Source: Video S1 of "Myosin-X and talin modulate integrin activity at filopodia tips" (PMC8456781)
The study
The authors use U2-OS human osteosarcoma cells to ask how integrin adhesion receptors are regulated in filopodia, thin actin-rich protrusions, and what the motor protein myosin-X (MYO10) and its integrin-binding FERM domain do there.

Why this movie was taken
It compares live cells expressing one of two EGFP-tagged constructs, plated on fibronectin. Left panel ("Myo10 wt"): full-length MYO10. Right panel ("Myo10 DeltaFERM"): MYO10 lacking its MyTH4/FERM domain. The single grey channel is EGFP-MYO10; MYO10 is known to move along actin to filopodia tips, and the authors tracked bright MYO10 spots to follow filopodia. U2-OS cells have low endogenous MYO10. Airyscan confocal, 40x objective; stated as one picture every 5 s over 20 min. Each panel has its own clock (apparently min:s), and they differ: left ends at 20:11, right at 14:55, so the panels do not play at the same rate. Scale bars 25 µm.

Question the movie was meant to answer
How do the MYO10 spots and filopodia behave over time in cells with each construct, and does behaviour differ between them?

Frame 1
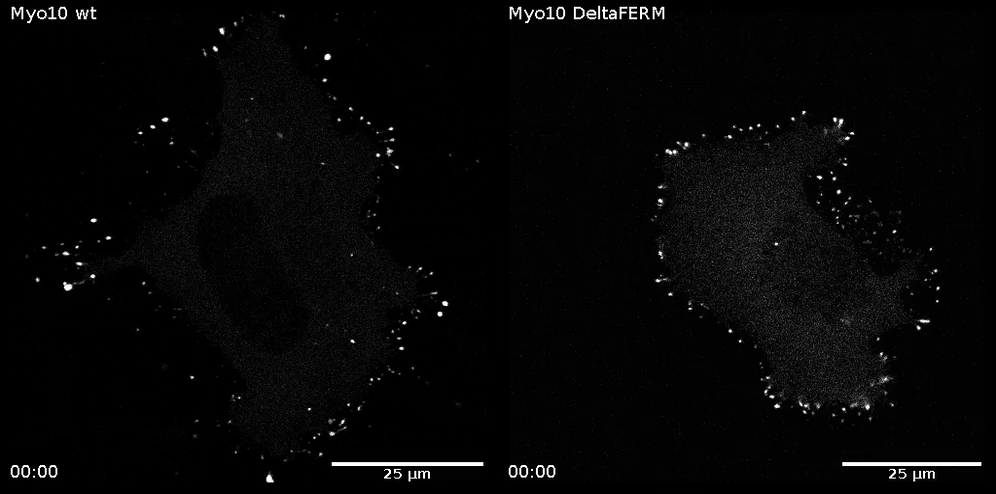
Both U2-OS cells carry motor-competent MYO10 that has gathered in bright spots around the cell margin, most likely at filopodia tips. Filopodia are thin bundles of parallel actin whose barbed ends point outward. From other work, MYO10 dimers walk toward those ends and build up at the tip, while actin polymerisation pushes the tip out and retrograde flow pulls the bundle back. The tip can also carry integrins, which may bind the fibronectin below and steady the filopodium. MYO10's MyTH4/FERM domain binds the integrin β tail, so removing it tests what this link adds beyond transport by the motor.

Already, DeltaFERM forms peripheral spots, so the domain is not needed for MYO10 to concentrate there. A diffuse cytoplasmic pool remains in both cells, with the wild-type nucleus largely excluding it. Many wild-type spots lie several micrometres beyond the cell body, notably around the tapering process, suggesting long filopodia with shafts too faint to see. Most DeltaFERM spots hug the margin, suggesting shorter protrusions, except in a concave bay where many fainter spots are scattered; these could be filopodia reaching across it or material left by a retracted edge. One cell per construct and one time point cannot show stability or adhesion.

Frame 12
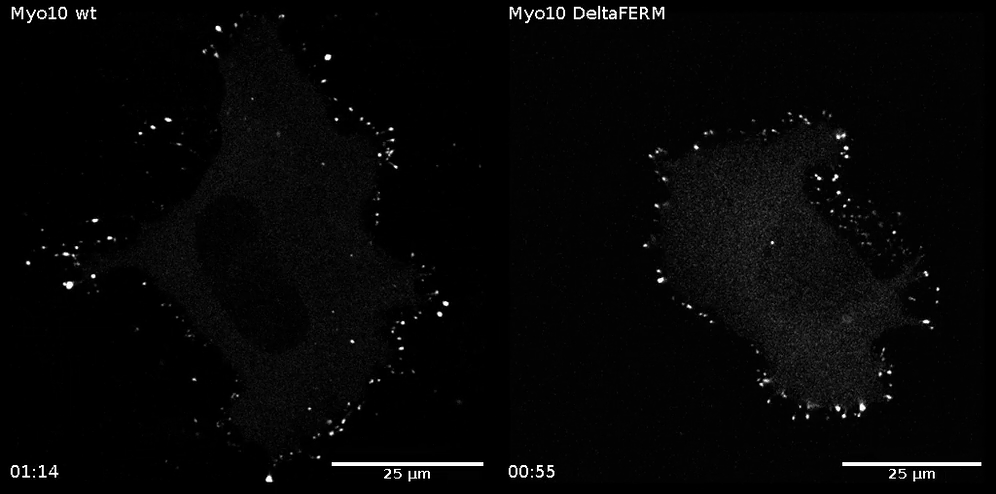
Most wild-type tips hold their ground, while DeltaFERM tips rearrange within a minute. The brightest wild-type MYO10 spots near the tapering process and the pair off the opposite side are almost where they were 74 s ago. Their filopodia have probably balanced actin growth against retrograde flow, perhaps with tips gripping fibronectin. The outermost tip beyond the process is an exception: it swings outward and sideways by about 3 µm while staying a compact spot, so this long filopodium is probably free of the substrate near its end.

In only 55 s, the DeltaFERM cell reshuffles its marginal spots. Its upper-left corner cluster splits into spots farther out, a patch at the upper-right corner brightens and then breaks into small spots, and along the lower edge many small spots give way to fewer, brighter ones, possibly as neighbouring filopodia merge. Weaker integrin coupling could leave these tips less anchored, but a more active edge would look similar.

The scattered spots in the bay largely keep their pattern, favouring substrate-held tips or remnants over freely moving filopodia. DeltaFERM tips are therefore not uniformly unstable.

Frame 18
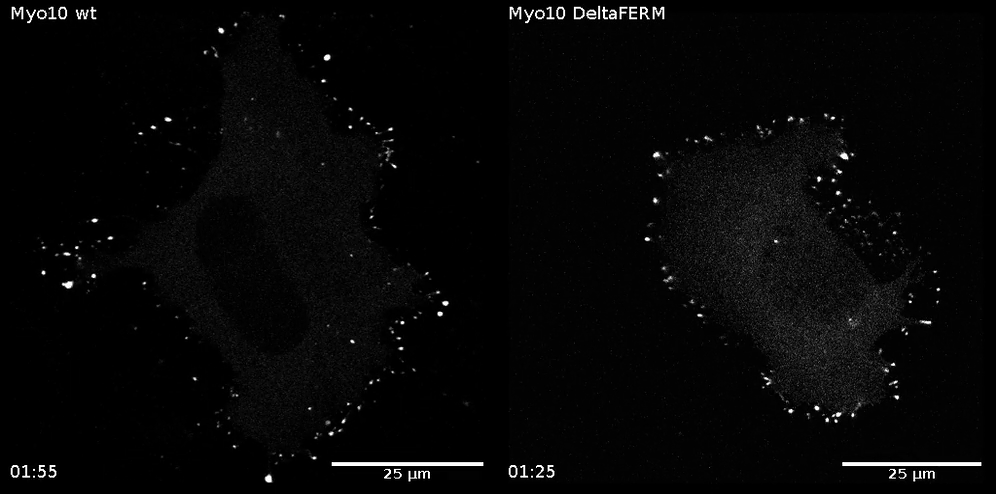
The two MYO10 populations keep diverging, but this interval shows that wild-type tips are not simply locked in place. In the wild-type cell the outermost tip beyond the tapering process swings back about 3 µm within the first 15 s, to near where it began the movie, then stays within 1 µm of there. At about 0.2 µm/s this is several times faster than the rearward flow of about 0.03 µm/s measured in other myosin-X filopodia (PMC6689027), so bending or sweeping of an unattached filopodium is more likely than retraction; tip sweeping is known from other cells (PMC8960877). The brightest tip near it, like the pair on the opposite side, hardly moves. Stability therefore looks like a property of each filopodium.

The DeltaFERM cell keeps reorganising over 30 s. Spots at both upper corners gather into single bright foci, the brightest focus on the lower edge disperses as others form beside it, and this edge edges outward by roughly 1 µm. Motor domains can evidently keep regathering at moving actin ends without the MyTH4/FERM domain. Edge advance may carry these tips, so weaker adhesion remains unproven. The bay spots again largely stay put.

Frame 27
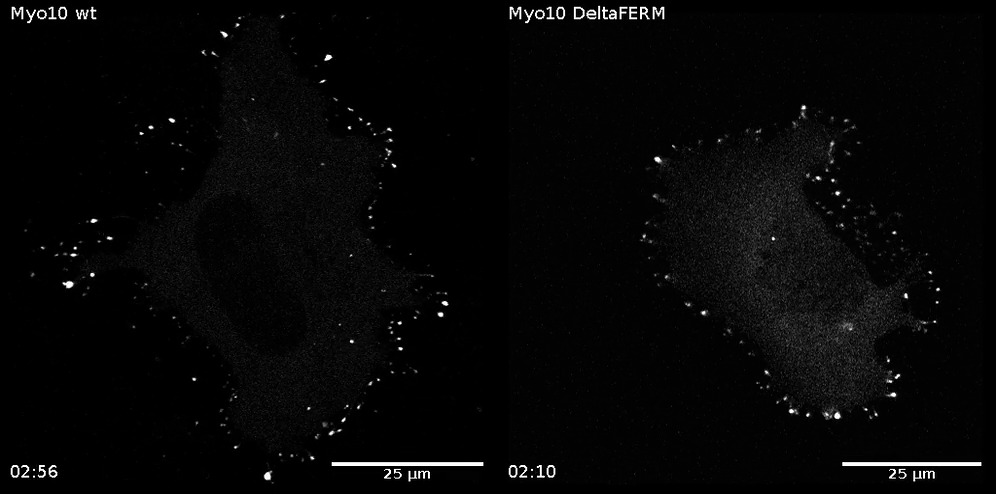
Wild-type filopodia mostly stay balanced, but the outermost tip beyond the tapering process keeps sweeping. Its MYO10 spot swings about 3 µm sideways by 02:15, then returns and ends nearly 2 µm farther out than it began, dimming to about a third of its brightness on the way. A filopodium whose end tilts in and out of the focal plane would do this; growth may add to the outward part. The brightest tip there and the pair on the opposite side hardly move over 61 s.

In 45 s, the DeltaFERM cell rebuilds its upper-right corner: the bright focus disperses while smaller spots appear 1–2 µm farther out along the upper edge. On the lower edge, MYO10 forms a streak at 01:40, then a spot inside the margin at 01:50 that fades within seconds, leaving bright foci at the edge. A filopodium may have collapsed or folded back and been dismantled, though a brief dorsal cluster is possible. The upper-left focus and many bay spots persist, so without the MyTH4/FERM domain some tips still hold position.

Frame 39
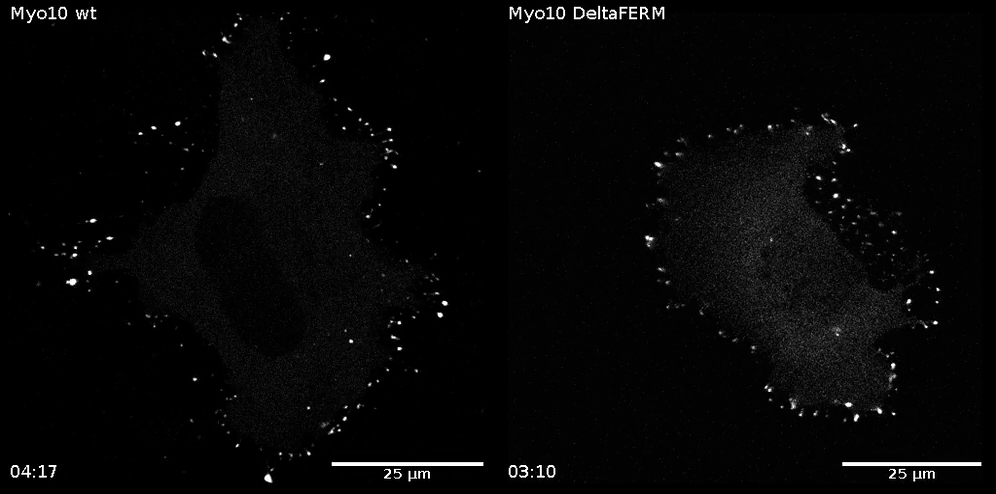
Without the MyTH4/FERM domain, MYO10 keeps moving from one set of filopodia to another, while wild-type MYO10 mostly stays with the same tips. Over 60 s, two bright DeltaFERM foci on the lower-left margin dwindle to faint patches, largely within the first 30 s, as another focus builds farther up that side. The large focus on the lower edge spreads into a patch around 02:40, then breaks into smaller spots. These tips have probably lost MYO10 as their actin bundles shortened, freeing motors for other barbed ends, although tips leaving focus would also dim. The side and lower margins barely advance here, so edge protrusion alone cannot explain this turnover.

In the wild-type cell, the pair opposite the tapering process and the bottommost tip hold position for 81 s, and the brightest tip beyond the process creeps inward by only about 0.6 µm, suggesting near-balance between growth and rearward flow. The outermost tip instead swings out until about 03:50, then back by about 3 µm, and blurs until it is barely visible at 04:17, most likely because its end lifts out of focus. The DeltaFERM bay spots still largely persist, so some other linkage can keep MYO10 in place there.

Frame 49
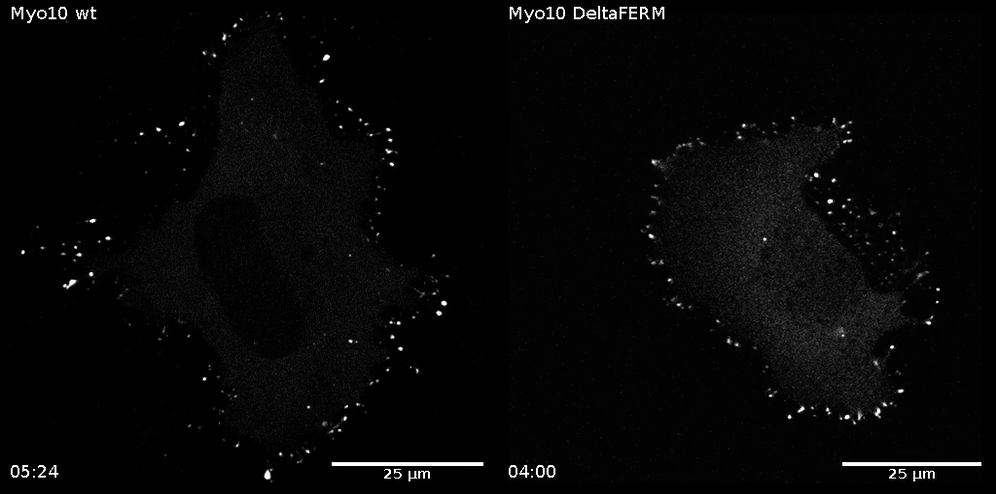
Wild-type MYO10 shows that a tip can travel far and keep its motor. The outermost spot beyond the tapering process is a faint blur at the start, then sharpens from about 04:44 and moves about 4 µm in 20 s, nearly 6 µm in all by 05:24, as a compact bright spot. The speed, about 0.2 µm/s, and the return of focus suggest a lifted filopodium swinging back down toward the substrate, with growth perhaps contributing. The brightest tip below it stretches into a short streak but barely moves, and the pair on the opposite side hold position, so movement is still set filopodium by filopodium.

The DeltaFERM cell instead redistributes its MYO10 over 50 s. The row of spots beside the lower cleft smears into a faint patch by 03:25, then leaves only a few small spots, while the large focus on the far side breaks into a chain of smaller ones. Filopodia there probably shorten or separate, and their motors are shared out among other actin ends. Many lower-edge and bay spots persist, so this turnover is local.

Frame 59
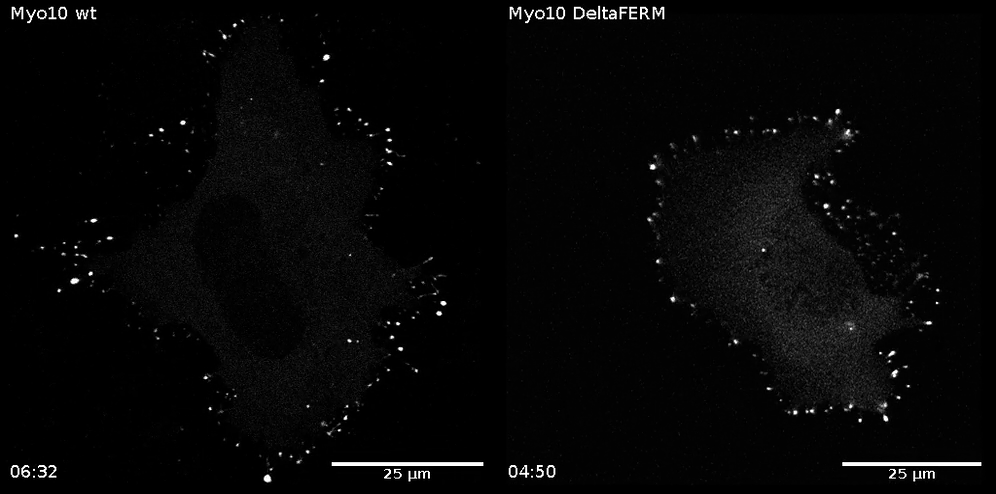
Loss of the MyTH4/FERM domain still lets MYO10 return to a margin it has recently left. Beside the DeltaFERM cell's lower cleft, an arc of small spots appears by 04:10 and grows into several bright ones by 04:50, so new or regrown filopodia there are probably recruiting motors again. Meanwhile the crowded lower-edge row thins, consistent with a shared motor pool but not proof of transfer. The earlier description of the bay as static needs tempering: one bright bay spot shifts about 1 µm toward the cell, suggesting that at least some spots there are tips still coupled to it.

In the wild-type cell, the outermost tip beyond the tapering process moves about 3 µm, largely sideways relative to the process, while remaining compact. Its filopodium probably pivots, indicating that this tip is not firmly anchored. The bright streak below it resolves into a compact focus with a smaller spot alongside, whereas the opposite pair again holds position.

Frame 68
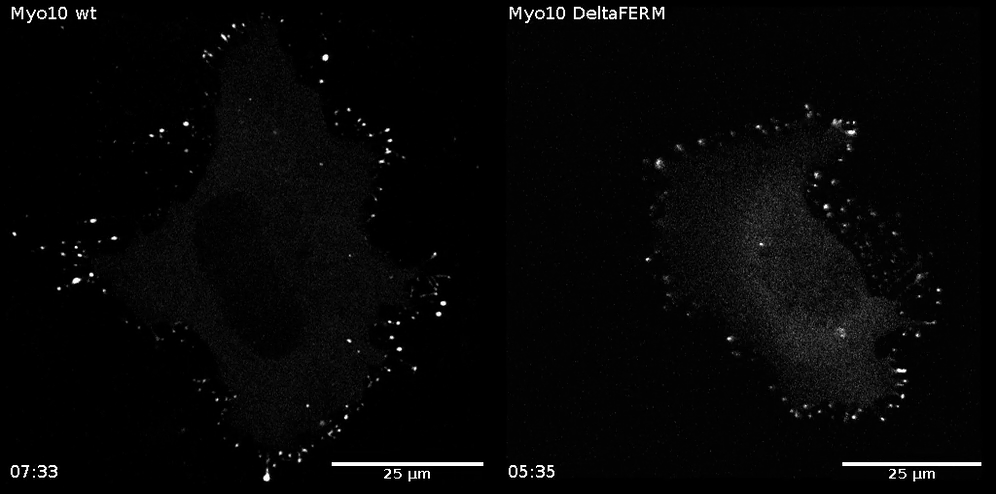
Wild-type filopodia spend this minute near balance. The outermost tip beyond the tapering process still sways, by up to about 1.7 µm within 15 s, but ends within 0.5 µm of where it started and stays bright, so it is neither growing nor shortening much while its end remains free to move. The bright tip below it, the opposite pair and the bottommost tip hold. Just above that pair, however, a MYO10 streak gives way to separate spots, so wild-type filopodia still rearrange locally.

In 45 s, DeltaFERM tips lose and redistribute MYO10. A bright focus on the lower-left margin spreads into a weak patch by 05:10 and is nearly gone by 05:35. At the lower corner, MYO10 stretches into a radial streak at 05:00–05:05, shrinks to a compact spot by 05:20, then gives way to small spots. Motors may be moving along a bundle that later splits or shortens, though a tilting filopodium could look similar. The spots that regrew beside the cleft remain bright, and the bay pattern largely persists, so turnover without MyTH4/FERM is still patchy.

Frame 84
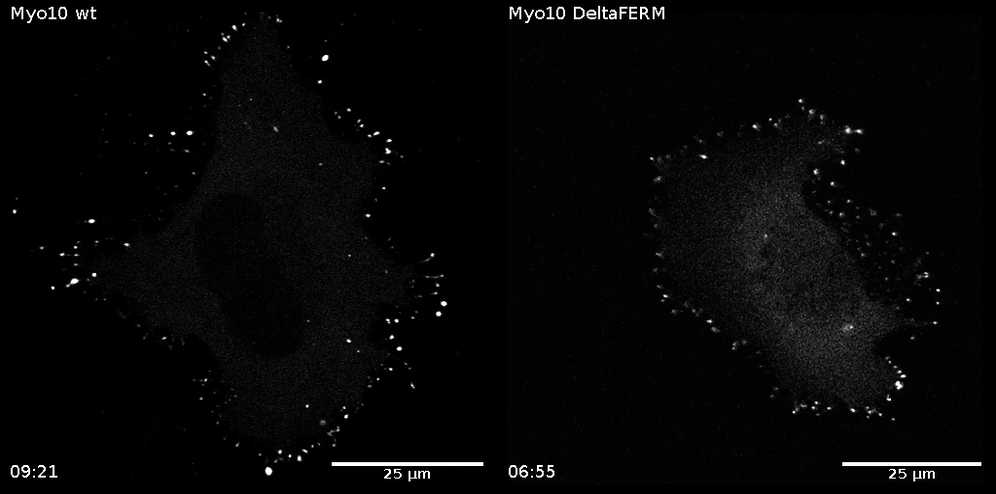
A quiet wild-type filopodium starts to grow here, and MYO10 goes with its tip, whereas DeltaFERM clusters come apart. On the lower-right wild-type margin a spot that had stayed in place since 00:00 while brightening stretches into a streak at about 07:40–07:47; by 08:41 a compact tip has moved about 2.5 µm outward, leaving small spots behind along its presumed shaft. Actin growth probably overtook retrograde flow there. The outermost tip drifts sideways nearly 4 µm in 108 s, and the bottommost tip draws in about 1 µm after roughly 08:27 while staying bright. The tapering process itself broadens from about 3 to 6 µm near its end, its lamella filling in among filopodia that stay put. The opposite pair again holds.

In 80 s, the DeltaFERM cell loses its upper-left focus, which had smeared and regathered by 06:05: MYO10 is compact at 06:15, a diffuse patch by 06:30, then scattered small spots. Nearby, a spot on the upper margin travels about 2 µm inward between 06:30 and 06:55, perhaps on a filopodium carried rearward or folding over the cell. Spots beside the lower cleft regroup into a brighter cluster, while many bay spots persist.

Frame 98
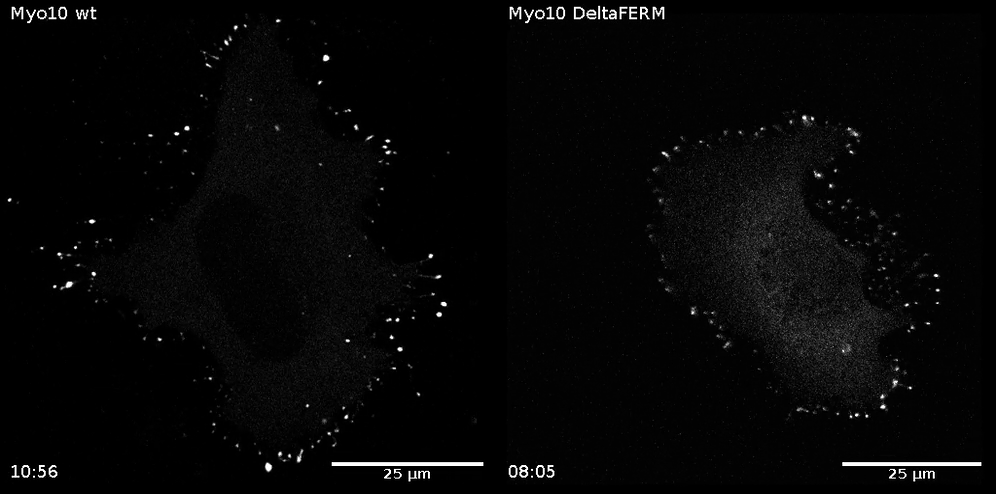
In both cells some filopodia move, but wild-type tips keep their MYO10 as they do so. The outermost wild-type tip beyond the tapering process drifts about 2 µm more, mostly by 09:55, then slows, and the growing tip on the lower-right margin extends nearly 2 µm. In both, actin growth or pivoting apparently carries the motors along. The opposite pair holds, while the bottommost tip goes on drawing in slowly, by about 0.6 µm, still bright, as if rearward flow keeps slightly ahead of growth.

In the DeltaFERM cell, the outermost upper-margin tips draw back nearly 3 µm, mostly within 25–30 s, and MYO10 regathers into a bright focus at the lowered edge. Rearward flow or folding probably outpaced growth there, without excluding motors from the remaining barbed ends. The cluster beside the lower cleft stays bright until 07:40, then thins into small spots by 07:55. Many bay spots persist.

A tight cluster of MYO10 puncta beside the nucleus, still until 07:40, travels about 4 µm in 25 s, while the compact spot on the other side of the nucleus stays put. That is rather fast for retrograde flow. The cluster may be transported vesicles, since MYO10 retains its phosphoinositide-binding PH domains, but an aggregate is possible.

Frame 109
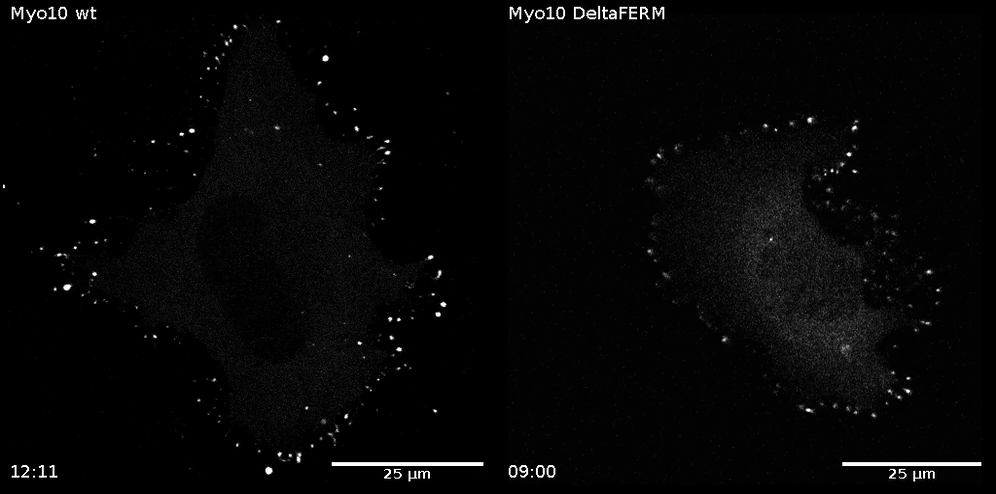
Wild-type MYO10 again rides growing filopodia outward without dispersing. The lower-right tip that had begun to extend advances about 4 µm more, nearly all by 11:44, then stops. Actin growth probably outran retrograde flow until growth slowed or the tip gripped fibronectin; the movie cannot separate these. The outermost tip beyond the tapering process first swings back about 1.4 µm, then from about 11:23 moves out to the edge of the imaged field, beyond which it cannot be followed. The brightest tip below it shifts under 1 µm, and the opposite pair holds.

In the DeltaFERM cell, the spots beside the lower cleft pile into a dense patch between 08:15 and 08:30, then resolve into separate marginal spots by 08:50. Filopodia there may have briefly folded together or been caught in a small ruffle. One lower-left focus fades after 08:30 while its neighbour stays bright, and a bay-edge focus below the upper-right corner breaks up before a chain of spots appears there by 09:00. MYO10 is thus still being re-sorted locally. The internal cluster and spot now move little, so the earlier fast run was brief.

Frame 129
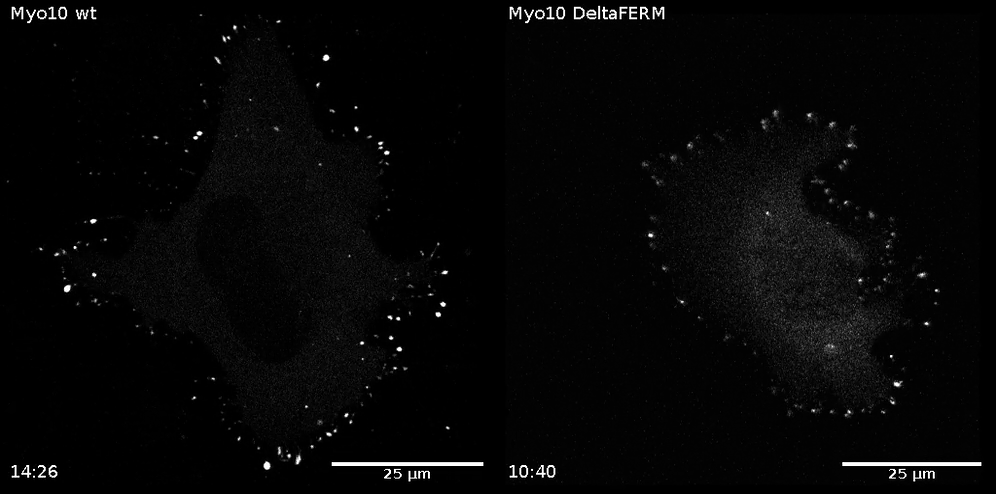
Filopodia in both cells keep switching between growth and pause, and wild-type MYO10 also redistributes at one site, so losing tip signal is not unique to DeltaFERM. The isolated lower-right wild-type tip, which had stopped, advances about 3.5 µm, mostly between 12:31 and 13:18, and pauses again, still compact; its earlier halt was not permanent anchorage. Above the stationary pair, a bright cluster fades into streaks and then small spots. Above the tapering process, two bright tips creep about 1.5–2 µm toward the cell and nearly meet, keeping their MYO10, as if slow rearward flow outpaces growth in both. The outermost tip leaves the field by about 13:50.

In the DeltaFERM cell, the upper-left cluster smears by 09:35, partly perhaps through slight defocus, then a row of spaced tips appears by 10:05. Beside the lower cleft, MYO10 concentrates into a bright focus by 10:05 and later weakens. The cell body bulges several micrometres into the bay.

The compact internal DeltaFERM spot, quiet until now, runs about 3 µm between 09:15 and 09:35, while the perinuclear cluster that ran earlier shifts about 2.5 µm before 09:15 and then stays put. Stop-and-go motion of separate bodies favours vesicle transport, though it does not prove it.

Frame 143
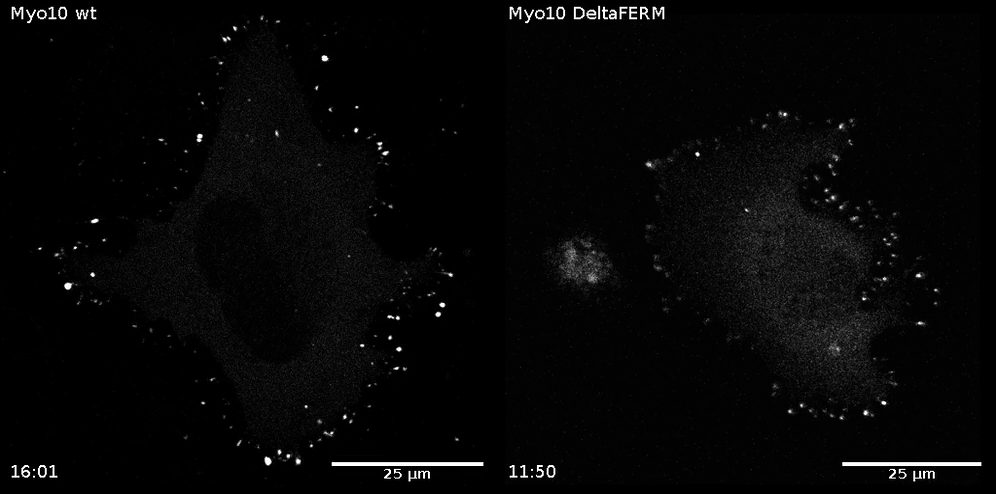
The pale, lobed body about 11 µm across beside the DeltaFERM cell is probably a floating rounded cell or cell fragment from an expressing cell. It appears within 10 s, with no matching loss or deformation of the adherent margin. Faint, fuzzy patches against the margin at 11:25 and well below at 11:40 could be the same body drifting through focus, so I would exclude it from the filopodia comparison.

DeltaFERM filopodia keep turning over. MYO10 on the left margin regathers into bright foci at 11:05, then fades to weak spots, while an upper-margin spot draws about 2 µm inward from 11:25 yet stays compact, perhaps carried by rearward flow. The compact internal spot travels about 4 µm by 11:15, swings back about 2 µm by 11:25, then stops; reversal strengthens the vesicle reading.

The brightest wild-type tip and the opposite pair hold, and the lamella of the tapering process has crept out until bright tips lie at or just inside its edge. Above it, the two converging tips merge into one focus. The lower-right tip advances another 2.5 µm but dims, through MYO10 loss or tilting out of focus.

